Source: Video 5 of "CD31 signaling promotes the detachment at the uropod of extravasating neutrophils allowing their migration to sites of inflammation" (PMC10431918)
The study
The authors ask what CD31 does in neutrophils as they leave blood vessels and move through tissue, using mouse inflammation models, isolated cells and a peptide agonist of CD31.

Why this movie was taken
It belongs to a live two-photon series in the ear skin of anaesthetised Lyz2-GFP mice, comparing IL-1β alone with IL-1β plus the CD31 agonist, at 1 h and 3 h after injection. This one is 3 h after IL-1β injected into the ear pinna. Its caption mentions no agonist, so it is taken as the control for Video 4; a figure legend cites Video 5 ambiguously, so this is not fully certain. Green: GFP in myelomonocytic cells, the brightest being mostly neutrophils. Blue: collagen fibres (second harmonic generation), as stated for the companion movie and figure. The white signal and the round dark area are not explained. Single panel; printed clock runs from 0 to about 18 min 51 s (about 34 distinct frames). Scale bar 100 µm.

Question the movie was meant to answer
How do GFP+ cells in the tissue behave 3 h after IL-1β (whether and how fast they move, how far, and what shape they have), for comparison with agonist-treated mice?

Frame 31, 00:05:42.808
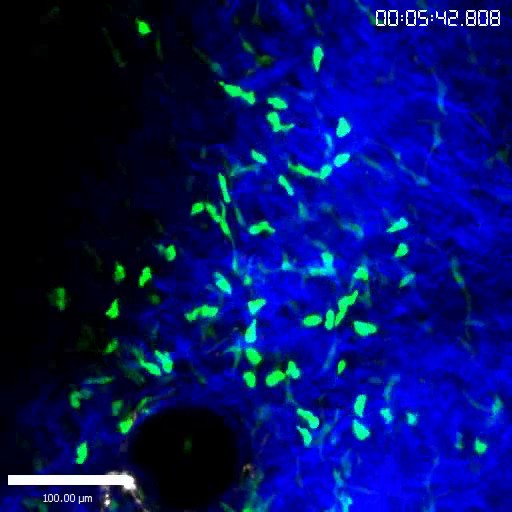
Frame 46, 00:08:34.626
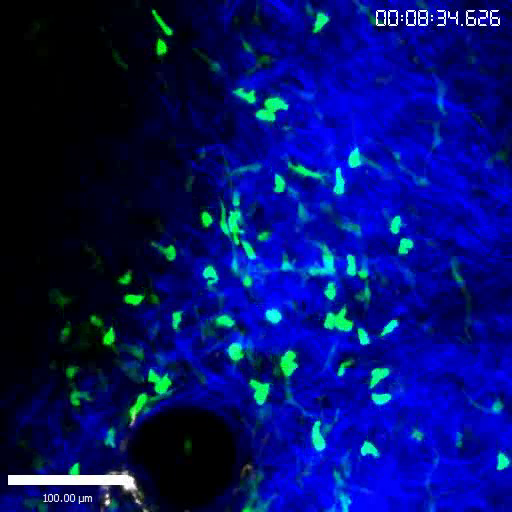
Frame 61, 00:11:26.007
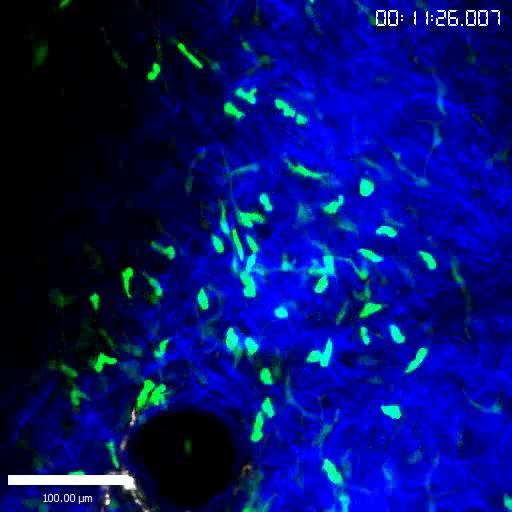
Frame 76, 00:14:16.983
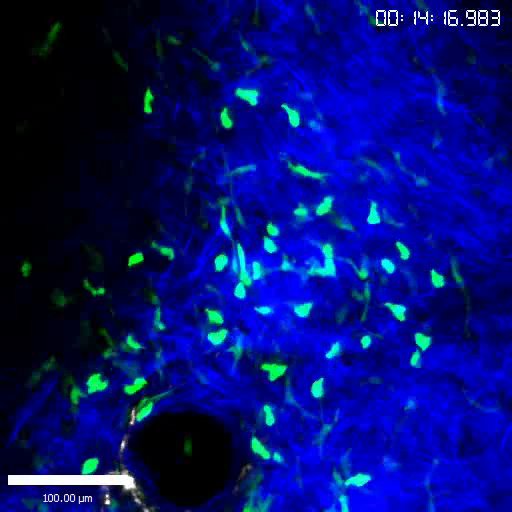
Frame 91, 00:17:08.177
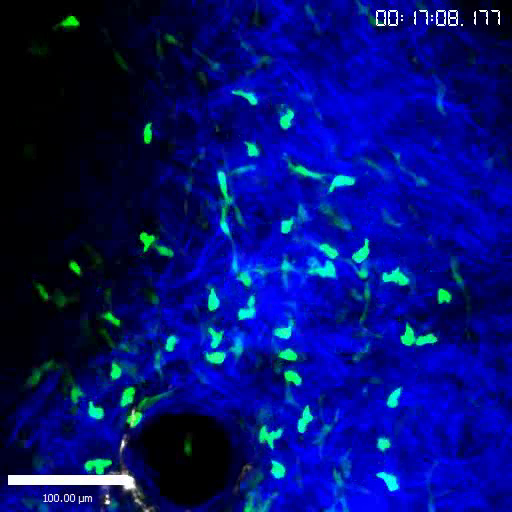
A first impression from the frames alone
Two-way neutrophil traffic on one line beside a stationary slender cell. Seen: from about 5:08 several neutrophils bunch along the slender cell and elongate parallel to it. A rod slides toward its lower end and stalls by about 14:17. A rod, apparently the same one, then glides about 60 µm the other way by 17:08 and continues past the upper end, while other neutrophils leave from the lower end. The reversed rod runs against the population bias and is among the fastest cells. Inference: a physical track explains opposite directions on one line, and the extension past the slender cell, better than attraction to that cell. The slender cell may itself lie on a vessel or nerve. Identity of the rod during the stall is not certain, because cells overlap there.

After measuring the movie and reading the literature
Rod-shaped neutrophil shuttles along a fixed narrow line
In one movie of inflamed mouse ear skin, one neutrophil squeezed into a thin rod crept along a fixed line, stopped and raced back the same way, and two other rods used a second line one after the other, as if inside very narrow tubes such as capillaries, although no vessel was labelled.

What could not be tested comes first: no vessel is labelled, the collagen signal shows no dark lumen along either line, and the finding rests on one field with one reversing cell.

Most neutrophils here are compact, about 8 µm wide, and wander through the dermis. A few are thin rods, 4-5.5 µm wide and 22-38 µm long. Of 29 thin-rod detections, 27 belong to four passages on two curved lines. When the same line shapes were placed at 1,000 random positions and angles, none had more than one time point with an aligned rod; each real line has 14. The real lines were drawn from the rods, so this shows rarity, not an independent prediction. Cell density on the lines is not significantly raised, so 'traffic' overstates it.

On the centre-left line a rod descends about 89 µm, is hidden among other cells from 7:26 to 9:43, then a rod creeps on, stops, and at about 14 min reverses. Its upper end can be traced throughout that reversal. It returns about 91 µm at 23 µm/min, within 0.8 µm of the downward path, faster than any window of the automatic tracks and against the general downward bias. So one cell certainly reverses; that it is the cell that first descended is likely, not shown.

On the upper-left line, which the first reader did not report, two rods pass about 7.5 min apart with paths no more than 0.6 µm apart. Both thicken as they reach other cells at the end.

A fixed narrow guide is the best explanation. Attraction to the slender cell is not: density beside it equals random lines, rods are as thin above it, and the rod runs between two slender cells about 6 µm to either side. A capillary lumen fits best, but a perivascular sleeve or nerve sheath remains possible, and the apparent shape change at the junction speaks somewhat against a closed vessel.

The source paper, in Figure 4, its supplement and the passages read, reports none of this. The phenomenon is known: in S. aureus-infected mouse skin, neutrophils 'elongated like sausages' crawl back and forth inside capillaries under 10 µm wide, rarely with sterile beads and never emigrating (PMC4192594). What is left as new is the sterile IL-1β setting, and that is unproven. None of three other movies clearly repeats it, two of them being poor tests. An intravenous dextran or CD31 label would decide.

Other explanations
1. Perivascular or sub-pericyte sleeve (about 18%). For: flanking slender cells, shape change at the junction. Against: very uniform rods; PMC4192594 z-stacks placed similar cells inside.
2. Nerve sheath, lymphatic, collagen or muscle cleft (about 12%). For: would also give a fixed line. Against: SHG shows neither fibre nor gap along it (weak test).
3. Attraction to the slender cell (under 5%). Against: cell density there equals random lines (11 v 10); rods run about 6 µm to its side and just as rod-like above it; the second line behaves alike.
4. Two different cells for the descent and the return: not excluded for k13-17 (about 20%), but the reversal at k18-33 is one continuous upper tip.
5. Chance coincidence of paths: the automatic search over 54 tracks with net >25 µm found one other reused pair, 23 µm long, of ordinary-width cells, so short path reuse does occur without a rod.
6. Drift: excluded (<=0.2 px). Slow displacement by pressure in a blocked capillary: not excluded.

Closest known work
PMC4192594 (opened), nearest: Harding 2014. In mouse skin a subset of neutrophils 'elongated like sausages and crawled back and forth in a linear fashion' over a few hundred µm inside capillaries under 10 µm (PECAM-1, z-stack) around S. aureus beads. SAME: rod shape, two-way linear motion, skin. DIFFERENT: infection, labelled vessels, fewer than one per 10 capillaries with sterile beads, no emigration seen. LEFT AS NEW: only the setting (sterile IL-1β, ear, 3 h) and a possible exit at a junction, both without a vessel label.
PMC7220926 (opened in part): neutrophils take alternate capillary branches; no reversal in the passages read.
PMC8595366 (abstract only): reversal of neutrophil-like cells in straight microchannels.
PMC9672103 (abstract only): neutrophils move along pericyte processes outside the endothelium.
PMC4961461 (opened in part): dermal perivascular macrophages in mouse ear; its dextran+ subset was negative in a Lyz2-Cre reporter, so it does not identify the slender cells.

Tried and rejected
SHG dark-lumen test: no trough on either line, low power. Cell density on the lines: not above random lines, so heavy 'traffic' is rejected. Rotated-line control: run, supports elongation and alignment only on the lines, but the lines were chosen from the rods. Automatic path-reuse search: 40 µm or more only on the upper-left line, a 23 µm pair elsewhere; it missed the centre-left return, so not exhaustive. Automatic tracking through k13-17 failed, hence tip tracing. 'Several neutrophils elongating parallel to the slender cell': mostly transient overlap; clearly only the one rod fits the axis, and the others come and go by other routes.

